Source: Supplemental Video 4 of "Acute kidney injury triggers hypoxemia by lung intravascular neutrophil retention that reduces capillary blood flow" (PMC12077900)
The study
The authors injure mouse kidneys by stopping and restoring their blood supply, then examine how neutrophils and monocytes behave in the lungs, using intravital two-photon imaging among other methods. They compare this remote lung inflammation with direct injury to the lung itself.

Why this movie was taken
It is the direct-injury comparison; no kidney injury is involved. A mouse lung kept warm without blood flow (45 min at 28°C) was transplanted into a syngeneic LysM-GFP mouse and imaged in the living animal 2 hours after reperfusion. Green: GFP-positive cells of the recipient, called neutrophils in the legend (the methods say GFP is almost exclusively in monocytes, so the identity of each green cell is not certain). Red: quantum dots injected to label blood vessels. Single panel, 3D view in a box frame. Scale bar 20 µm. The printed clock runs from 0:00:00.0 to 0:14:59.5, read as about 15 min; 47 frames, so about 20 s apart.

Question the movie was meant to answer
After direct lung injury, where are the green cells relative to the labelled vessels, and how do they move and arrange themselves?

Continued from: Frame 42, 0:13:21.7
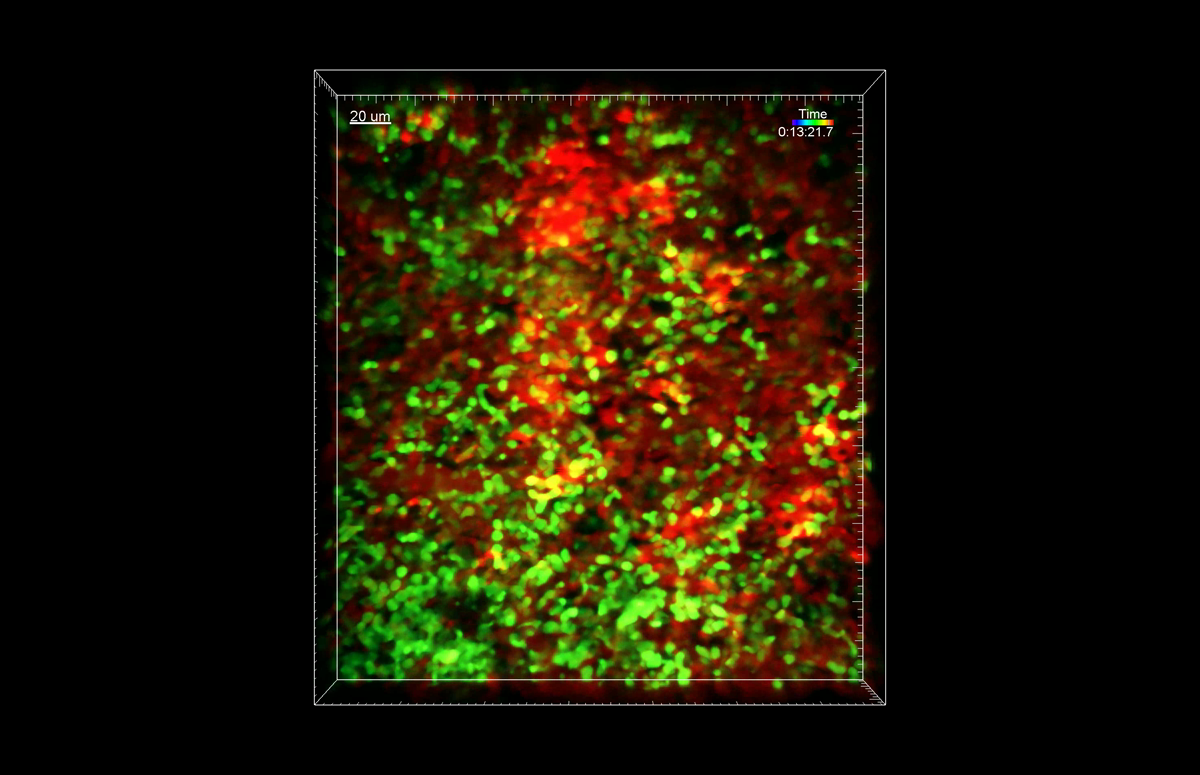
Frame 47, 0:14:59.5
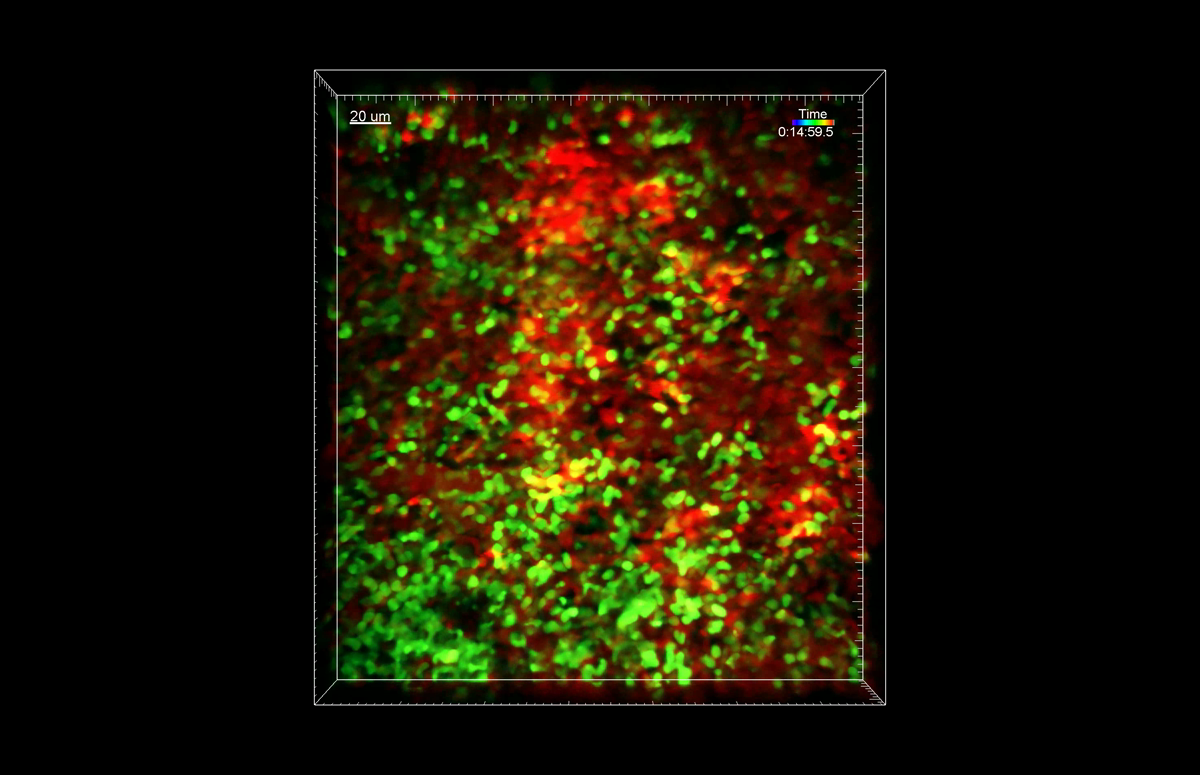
The graft ends the movie much as it began, with retained GFP-positive cells surrounded by others that stop briefly and move on. The quantum-dot patch on the mid-field cluster's lower flank shows both: its far tip stays occupied from 13:21 to 14:59, while cells along its body mostly come and go within 20 to 60 seconds. That suggests a favoured stopping point at the edge of a vessel, though occupants may be replaced.

Beyond the patch, a group of touching cells that form an X at 13:21 breaks up by 13:41. Next to them, a rounded cell has held its place to within about 2 µm since 8:48, and from 13:41 an elongated cell lies against it, so arrest is still being established. The bent cell in the stopping place beside the cluster persists, and the single file below the cluster stays nearly unchanged, as expected if its cells are stalled or adherent rather than queuing through.

The cluster and large aggregates hold without clear growth. The large upper quantum-dot patch neither spreads nor shrinks relative to the rest; its patchier look follows the dimming of both signals. Over 15 minutes, about six-tenths of the brief GFP appearances fall in a tenth of the field, much of it a narrow, branching route past the cluster. Retained cells beside a few still-used capillary paths would explain this; neither extravasation nor new swarming is demonstrated.

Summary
The blood-air barrier of this transplanted lung is a dense capillary mesh that narrows enough to slow leukocytes. In other mouse lung grafts, donor monocytes and alveolar macrophages recruit the recipient's neutrophils and monocytes, and monocyte IL-1β loosens the endothelium (PMC8026186). The GFP-positive recipient cells probably entered through blood during the two hours of reperfusion, and at 0:00 they already crowd the graft in dense aggregates and a mid-field cluster. About four in five bright cells stay within roughly 2 µm over any two minutes, and the groups persist to 14:59 without clear growth, which points to adhesion, trapping or retention in tissue.

Between them, other cells keep exchanging, much of it along narrow, branching routes past the cluster. A curved string breaks up by 0:59, a loose group forms by 3:15 and is gone by 3:54, and one stopping place empties and refills repeatedly before a cell stays there from 12:43. Arrest also continues, as one rounded cell holds its place from 8:48 to the end. The cluster is not rigid: one lobe closes around quantum-dot signal at 5:13 and is clearly open again by 10:26. The main quantum-dot patches do not spread. Both signals dim by over a third and then step up together near 11:24, so brightness is not read as biology. Established retention with local turnover is the dominant behaviour.

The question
The movie answers partly. The arrangement is clear: GFP-positive cells lie in persistent aggregates and clusters, with single cells and short-lived strings between them (0:00, 3:54, 9:46, 14:59). Some groups overlap quantum-dot signal throughout, notably the mid-field cluster, while about a third of cells lie where that signal is weaker than typical. The authors' legend states that more than 75% of neutrophils have extravasated. Many motionless cells are compatible with that, but projection and diffuse vessel signal prevent checking it here, and no cell is seen crossing a vessel wall. The mobile minority instead behaves as if confined to vessel paths. A commentary on the same study reports about 80% extravasation after LPS given into the lung, against more than 99.5% of neutrophils kept in vessels after kidney injury (PMC12077883). Frames 20 s apart allow slow cells to be followed but not those in transit. Neutrophils and monocytes cannot be separated, and no uninjured or kidney-injury lung is shown within this movie.

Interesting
1. One site beside the mid-field cluster is occupied again and again (0:00–1:57, 5:33–5:52, 6:31–7:49, 8:48–9:07, 9:46–10:06, 11:05, 12:43–14:59). It lies on a narrow route that holds much of the field's exchange: about six-tenths of brief GFP appearances fall in a tenth of the area. A still-perfused capillary with a bend or an adhesive patch could explain both. I am fairly sure of the reoccupation and the route, but not of the cause. Imaging every second with a vessel-wall label, with and without integrin blockade, would test it.

2. Quantum-dot-rich areas differ: the mid-field cluster keeps strong GFP overlap, whereas much of the large upper patch stays sparsely occupied. Vessel calibre, flow or adhesion may differ, or the cluster's cells may have taken up dots. The label itself may matter, since amine-coated but not carboxyl dots strongly recruit neutrophils in mouse lung microvessels (PMC11615809); the coating used here is not given. The contrast is fairly secure, its cause unknown. Single-plane imaging, flow measurement and a dextran label would help.

3. The cluster's lobe is closed at 0:00, open by 1:18, closed from 5:13 and clearly open by 10:26, while the group stays put. One member seems to stretch and round up again, which an adherent cell could do in or outside a vessel. I am moderately sure of the shape change, but not that a single cell makes it. Sparse labelling with Ly6G and monocyte markers, tracked in full depth stacks, could resolve this.

